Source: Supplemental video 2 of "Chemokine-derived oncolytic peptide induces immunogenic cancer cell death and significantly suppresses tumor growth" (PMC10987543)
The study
The authors test how CKS1, a 24-amino-acid peptide derived from the chemokine CXCL1 and first described as anti-angiogenic, affects cancer cells and non-cancerous cells in culture, and tumours in mice.

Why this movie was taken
To watch the peptide itself together with living cells. 4T1 mouse mammary carcinoma cells in a glass-bottom dish, in serum-free medium, were treated with 100 µM CKS1 tagged with the green dye FITC at its N-terminus. Green reports where the tagged peptide is; no other stain is described for this movie. Single panel, live confocal fluorescence, the zoomed-out version of Supplemental video 1. One frame every 10 s, 60 frames. The clock at top left gives the time after peptide addition (read as min:s) and runs from 05:00 to 14:50, so the first minutes of treatment are not shown. No untreated control is shown. Scale bar 50 µm.

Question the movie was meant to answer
Where is the tagged peptide relative to the cells over time, and do the cells' appearance and signal change during treatment?

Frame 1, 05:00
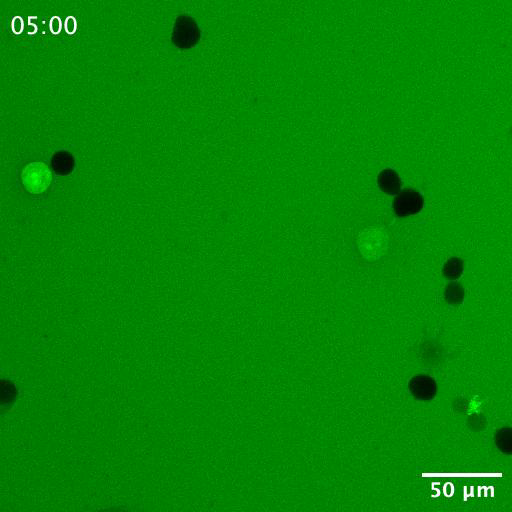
Each 4T1 carcinoma cell is enclosed by a plasma membrane that normally bars a 24-residue peptide from diffusing into the cytosol; entry would need endocytosis, translocation across the bilayer, or a breach. The experiment bathes these cells in FITC-CKS1, so the medium itself glows and the peptide acts as its own permeability probe: a sealed cell appears as a dark void, a leaky one fills.

Five minutes in, most cells still exclude the peptide. They are rounded, roughly 13–18 µm across, single or in touching pairs, and nearly black against the bath, so their membranes are largely intact. Two cells have already crossed over: one beside a dark neighbour, the other below a dark pair. Both are slightly larger, about 20 µm, and brighter than the medium, with brighter patches inside. Simple equilibration would only match the bath, so CKS1 is probably binding intracellular material, perhaps nuclear or nucleolar. Whether the peptide opened these cells or they were already dead cannot be told, since the first minutes are missing.

Several greyer profiles may be cells partly out of the focal plane rather than partly filled. The jagged bright cluster between two of them is probably aggregated peptide or peptide-coated debris.

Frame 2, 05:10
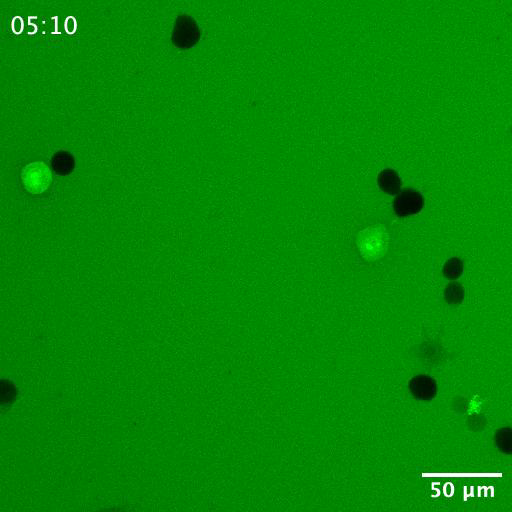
The filled cell below the dark pair is still taking up CKS1. In 10 s its whole interior brightens further above the bath, most strongly in the central patches, while the medium and neighbouring dark cells barely change. That argues against a general rise in signal, though a small focus shift within this one cell could contribute.

A free peptide of this size should spread through a 20 µm cell within seconds. A continuing rise therefore suggests that a partly leaky membrane limits entry, that internal sites keep binding peptide, or both. The patches gaining most favours binding, possibly in the nucleus, but no nuclear stain confirms it. This cell was probably breached recently, which weakens the idea that it had died long before imaging; whether CKS1 made the breach remains open.

The other filled cell changes much less, as expected if it opened earlier and is nearer saturation. The dark cells still exclude the peptide, so permeabilization is cell by cell rather than synchronous.

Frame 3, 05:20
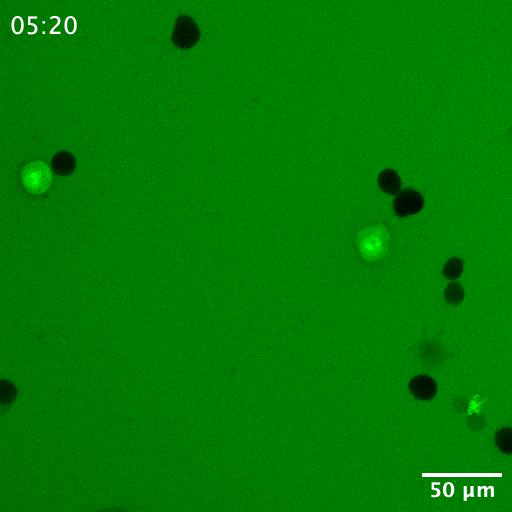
The recently breached cell keeps accumulating CKS1, and the gain is now concentrated in its interior. The central patches and the zone around them brighten into a broader bright core, while the peripheral cytoplasm changes little. The bath is slightly dimmer than 10 s ago, so a general rise in signal cannot explain this. Free peptide would level out across the cell, so the core probably holds binding sites that retain it. The nucleus and its nucleoli, rich in nucleic acid, are plausible candidates if the peptide is basic enough, but condensed cytoplasm or organelle membranes are not excluded.

The cell's outline holds, with no obvious swelling, blebbing or collapse, so its membrane lets peptide in without the cell visibly falling apart. The other filled cell stays nearly steady, still consistent with being closer to saturation.

No further cell has filled, but the dark cell touching this second filled cell shows the first hint of trouble: it widens from about 15.0 to 15.5 µm and its interior rises from 15 to 20% of bath level. Water and a trace of peptide may be starting to enter. The other dark cells still exclude CKS1 unchanged, so leakiness is not spreading generally.

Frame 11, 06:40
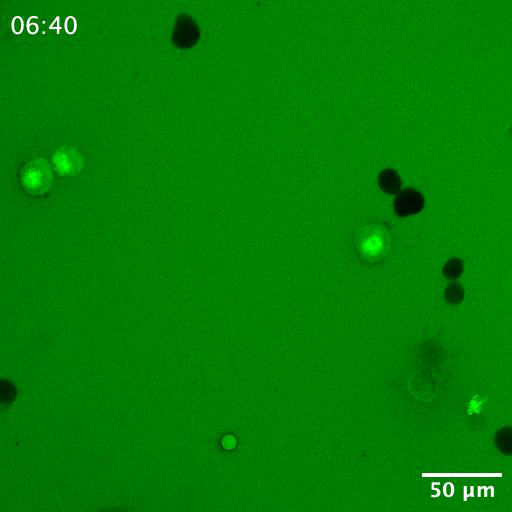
Two more cells lose their barrier while being watched, each swelling first and then filling within tens of seconds. The dark cell touching a filled one widens from 15 to 16 µm and greys by 05:30, matches the bath at 05:40 with only a faint peptide-coated outline, and exceeds it by 05:50, ending near 18 µm. CKS1 then concentrates in an off-centre interior patch, strengthening the case for binding sites. Ions and water probably enter through small lesions before peptide does, so the larger size of the cells already filled at the start probably reflects swelling too.

The lower dark cell near the jagged aggregate holds until 06:10, then widens from about 16.5 to 18.7 µm by 06:30 while still darker than the bath. It matches the bath at 06:40, again with a faint outline where peptide probably coats its membrane. A dim haze spreads around it from 06:20, darkening a star-shaped out-of-focus profile that was already there; this could be escaping contents or peptide-excluding swellings above the plane.

Both cells were sealed minutes into treatment, so they were not already leaky, though without a control CKS1 is not proven responsible. The upper dark pair still excludes peptide. A 9 µm filled body, perhaps a vesicle or debris, has appeared from an unseen source.

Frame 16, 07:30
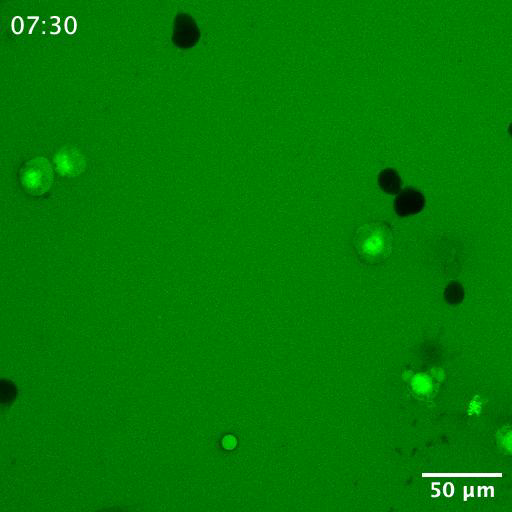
Membrane failure spreads to more 4T1 cells, each on its own schedule, and sealed cells become peptide sinks within about half a minute. The cell that matched the bath at 06:40 overshoots it by 06:50, then concentrates CKS1 in a compact core, again pointing to intracellular binding, possibly nuclear. From 06:50 to 07:10 it also pushes out rounded, peptide-filled blebs, probably where membrane detaches from the cortex, a lytic form not seen in the other filled cells. Small peptide-excluding specks appear below it; they may be shed vesicles or drifting debris.

The lower cell at the right edge greys by 06:50, matches the bath at 07:10 and is brighter by 07:20. The upper cell of the small pair starts to grey at 07:10 and is only a faint outline at 07:30, with a dim haze beside it from 07:10. A second haze starting with a breach ties the hazes to membrane failure, but they could be spilled contents or peptide-excluding blebs out of the focal plane. Its touching partner stays sealed, as does the upper pair, so breach depends on each cell's own membrane rather than contact. Another sealed cell, higher at the right edge, begins to bulge into view, by swelling or by moving.

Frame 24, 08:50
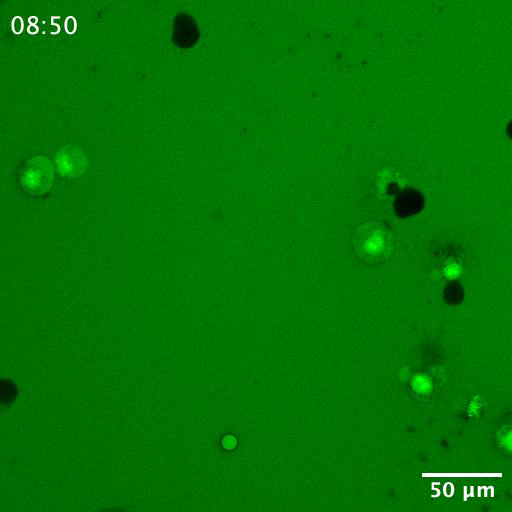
A sixth and a seventh 4T1 cell now fill with CKS1. The breached cell of the small pair exceeds the bath by 07:40, puts out peptide-filled blebs, and by 08:00 has a compact bright core. Bleb formation with a dense core is therefore a recurring outcome, alongside the round, swollen form. Blebs on both such cells later dim toward the bath while their cores stay bright, which fits mostly unbound peptide in blebs and binding, perhaps nuclear, in the core.

In the upper pair, the smaller cell greys slowly from 08:10, nearly matches the bath by 08:40 and brightens patchily by 08:50. It leaves an 8 µm round body still excluding CKS1, probably a sealed vacuole or membrane bleb. Its larger partner also keeps peptide out, yet has widened from about 18.4 µm at the start to nearly 20 µm, so water may be entering a cell that still bars peptide.

The haze beside the small pair does not clear within a minute and gains darker lumps. Freely diffusing cytosol should disperse within seconds, so cohesive cell remnants or out-of-focus blebs are more likely. New drifting dark specks may be shed vesicles, source unseen.

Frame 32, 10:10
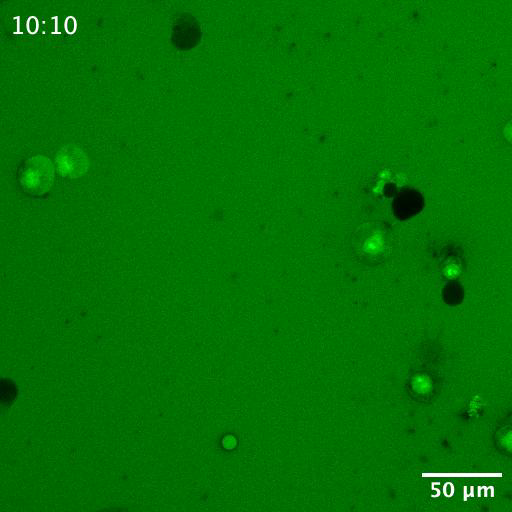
An eighth 4T1 cell loses its barrier and a ninth is losing it, at very different speeds. The upper cell at the right edge excludes CKS1 at 09:00 but is brighter than the bath by 09:20. The isolated cell at the top starts to grey at about 09:20 and is still only half as bright as the bath at 10:10. It swells as it leaks, from about 19 to 20.4 µm by 09:50, so water enters faster than peptide, as expected if its first lesions are small. In the same peptide bath, the difference in speed probably reflects breach size or number, and the isolated cell again shows that contact is not required.

The smaller cell of the upper pair concentrates CKS1 into bright lumps by 09:20, which later look more fragmented, so binding sites need not form one nucleus-like core. Its 8 µm body and larger partner remain sealed.

In the large filled cell below, the periphery fades toward bath level while the core stays bright, and blebs on the two blebbing cells fade from view. Weakly held peptide or its binding material is probably leaving, though bleb detachment is possible. Peptide-excluding specks are now more widespread, consistent with accumulating vesicles or debris.

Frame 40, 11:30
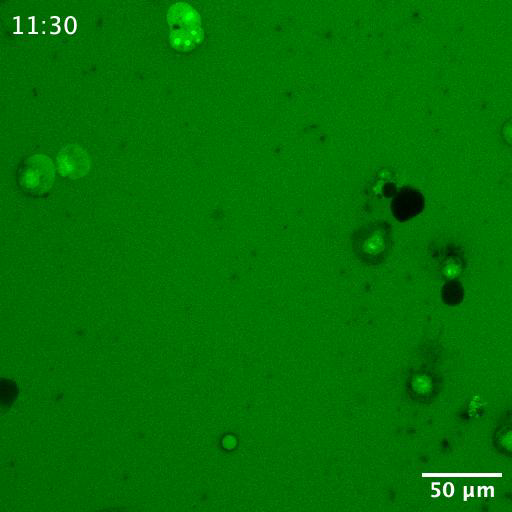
The ninth 4T1 cell, isolated at the top, completes its breach, turning from a slow leak into rapid filling. At 10:20 it is still mostly below bath level, with the first bright specks at its upper end; by 10:40 it exceeds the bath. This acceleration suggests that the membrane defect enlarged or multiplied. The cell also lengthens from roughly 23 to 31 µm as a second, peptide-filled lobe appears, probably a large bleb or swelling where the cortex gave way. Several round CKS1-rich spots in the original lobe resemble nucleoli, but could be other condensates. A small body between the lobes still excludes peptide.

In the large breached cell, the periphery falls below bath level by 10:50 while the core stays brighter. Peptide loss alone should stop at bath level, so my earlier explanation was incomplete: condensed remnants may exclude peptide, or bound FITC may be quenched or bleached. Both partner cells and the left-edge cell remain sealed.

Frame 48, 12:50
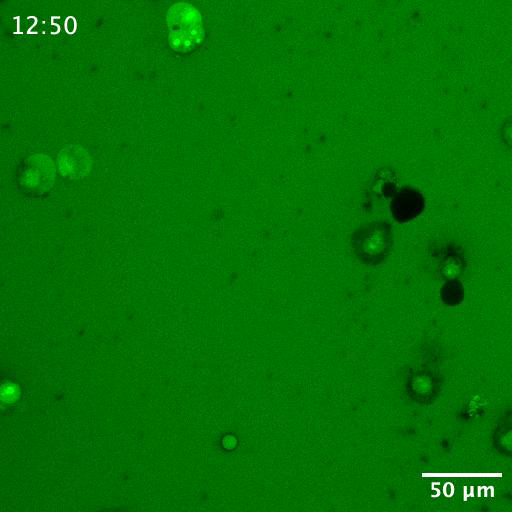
A tenth 4T1 cell, at the left edge, loses its barrier, and like earlier cells it swells first. Its visible part bulges by about 2 µm between 11:10 and 11:50 while it is still much darker than the bath. It largely excludes CKS1 at 11:40, greys by 12:00, nearly matches the bath at 12:10, exceeds it by 12:20 and has a compact bright core by 12:40. Filling through bath level to a bright core within about a minute repeats the sequence of breach, then retention at internal sites, possibly nuclear. Its tapered lower part no longer appears as a dark profile, leaving a rounded body above faint grey material, so the cell probably rounded up or part of it filled to bath level.

In several earlier-breached cells, the cores dim while the bath barely changes, and the upper right-edge cell falls to near bath level. Bound peptide or its binding material is probably leaving, or bound FITC is bleaching; the top cell's persistently bright spots argue against equal bleaching everywhere.

The two dark partner cells, the sealed body in the upper pair, now nearer 10 µm, and a dark sliver of a cell at the bottom edge still exclude peptide, showing that resistance varies widely between cells.

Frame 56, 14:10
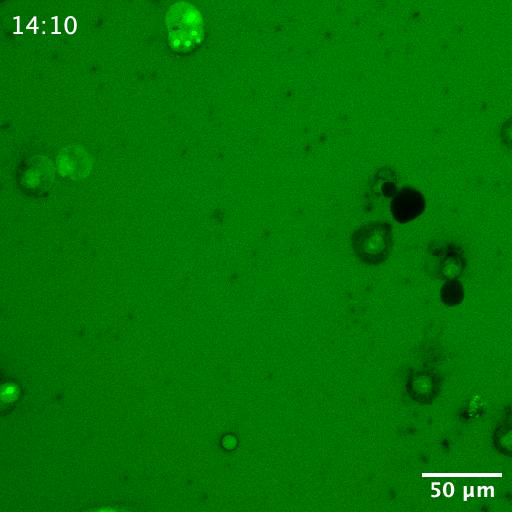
An eleventh 4T1 cell, cut by the bottom edge, loses its barrier in place, and one long-breached cell enters a late stage. The bottom-edge profile has excluded CKS1 since the start. It darkens and broadens slightly from 13:10 to 13:30, consistent with swelling, greys at 13:40, and its core exceeds the bath by 13:50. A bright core with a dimmer surround is in view by 14:10, so late breach follows the same course as early ones.

In the left-hand filled pair, the cell with the compact core holds its peptide-rich body above bath level until about 13:40. By 14:10 that body has dropped almost to bath level, leaving a faint outline and a core that still retains CKS1. The loss takes about half a minute and its touching partner dims far less, so bleaching alone is unlikely. More probably, the remaining membrane gave way further and soluble peptide-binding material escaped, while the core, possibly nuclear, kept its tightly held peptide. A faint dim zone beside the cell may be related.

The left-edge cell's signal narrows to a smaller core above a dim-rimmed lobe, while the top cell keeps its bright spots. Both dark partner cells and the small sealed body still exclude CKS1.

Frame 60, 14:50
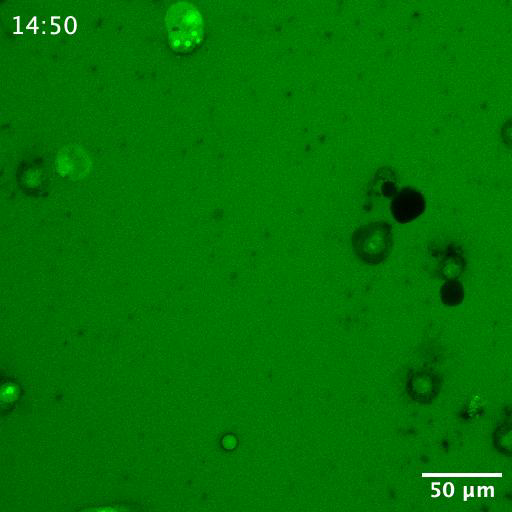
The long-breached cell of the left-hand pair finishes coming apart. The faint, peptide-coated outline of its swollen lobe, still facing the partner at 14:10, is barely traceable at 14:20 and gone by 14:30. That speed favours rupture or collapse of the lobe's remaining membrane over slow peptide loss, supporting the late membrane failure I proposed, though the lobe may instead have detached or left the focal plane. A CKS1-retaining core remains inside a ragged rim dimmer than the bath, probably the nucleus within condensed cytoplasm that admits little peptide. Several earlier-breached cells already have this form, so it looks like a shared late stage.

Its partner and the top cell keep their swollen bodies and bound peptide, so a breach need not lead quickly to collapse. Both dark partner cells still exclude CKS1, though they have widened since 05:00, the larger from about 18 to 22 µm and the smaller from about 13 to 15 µm. The small sealed body, now near 11 µm, has grown as well. By my count, nine cells opened on camera, one of them cut by the bottom edge, each on its own schedule; peptide-induced membrane lysis fits this, but without an untreated control it is not proven.

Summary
4T1 cells keep a peptide bath out only while their plasma membranes stay sealed. Sealed cells exclude FITC-CKS1, so each filling cell reports its own loss of barrier. At 05:00 two cells had already filled. Nine more opened on camera, starting to leak at about 05:30, 06:20, 06:50, 07:10, 08:10, 09:10, 09:20, 11:40 and 13:40; the last is cut by the bottom edge. Several widened just before or as they began to leak. Most passed from dark to brighter than the bath within about a minute; the top cell leaked slowly, then filled quickly. Overfilling shows that peptide is retained inside, often in a compact core that is probably nuclear. Some opened cells stayed round, while two pushed out blebs. Later, several lost peptide and became a core within a rim dimmer than the bath; one long-breached cell made this change between 13:40 and 14:30. Two cells still excluded peptide at 14:50, but both had enlarged.

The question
The movie answers this clearly for peptide location, partly for cell response. CKS1 stays outside sealed cells (dark profiles, 05:00). I found no bright rim before breach, although blur could hide a thin one; a peptide-coated outline shows when the interior reaches bath level (05:40, 06:40). Peptide then enters cell by cell and concentrates inside (06:40, 08:50, 12:50). Appearance also changes: cells swell, bleb or collapse, and signal rises, then often falls (12:50, 14:50). The sequence fits membrane lysis rather than gradual endocytosis, whose puncta in otherwise dark cells I did not see. In tumour cells, the lytic defensin NaD1 also causes rapid permeabilization with large blebs, then binds organelles including the nucleus (PMC5253418). Without untreated, scrambled-peptide or FITC-only controls, the movie cannot show that CKS1 caused the breaches, nor whether non-cancerous cells resist.

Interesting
1. Swelling runs ahead of peptide entry. The lower dark cell grew from 16.5 to 18.7 µm and the top cell from 19 to 20.4 µm while still darker than the bath; the two resistant cells grew from 18 to 22 and 13 to 15 µm. Small lesions may admit ions and water before peptide. In pyroptosis, calcium entry and swelling likewise precede entry of larger dyes (PMC6294780). A companion movie shows a calcein-loaded 4T1 cell dimming, enlarging and blebbing under CKS1 before sudden dye loss. Confidence is moderate: the larger resistant cell stayed equally dark, but focus may contribute in the smaller one. Test with z-stacks, a calcium dye, dextrans of several sizes and osmotic protectants.

2. Opened cells hold CKS1 above bath level, in cores or, in the top cell, round spots; later, rims fall below it. One core measured about 10 µm, against about 13 µm for Hoechst-stained nuclei in another CKS1-treated 4T1 movie, and in CT26 cells the tagged peptide marks nucleus-like bodies with brighter, nucleolus-like spots. A nuclear and nucleolar site is therefore likely, as for some short cationic peptides that condense with nucleolar RNA (PMC13352621), but unproven here. The rim's cause is unknown. Test with DNA and nucleolar stains, nuclease treatment, FITC alone and photobleaching controls.

3. A small body in the smaller cell of the upper pair excludes peptide for six minutes after its host opens and grows from about 8 to 11 µm. It could be a sealed bleb or vacuole taking up water through a membrane that still bars CKS1. Exclusion is clear; identity is uncertain. Test with membrane dye, cytosolic reporter and annexin V.

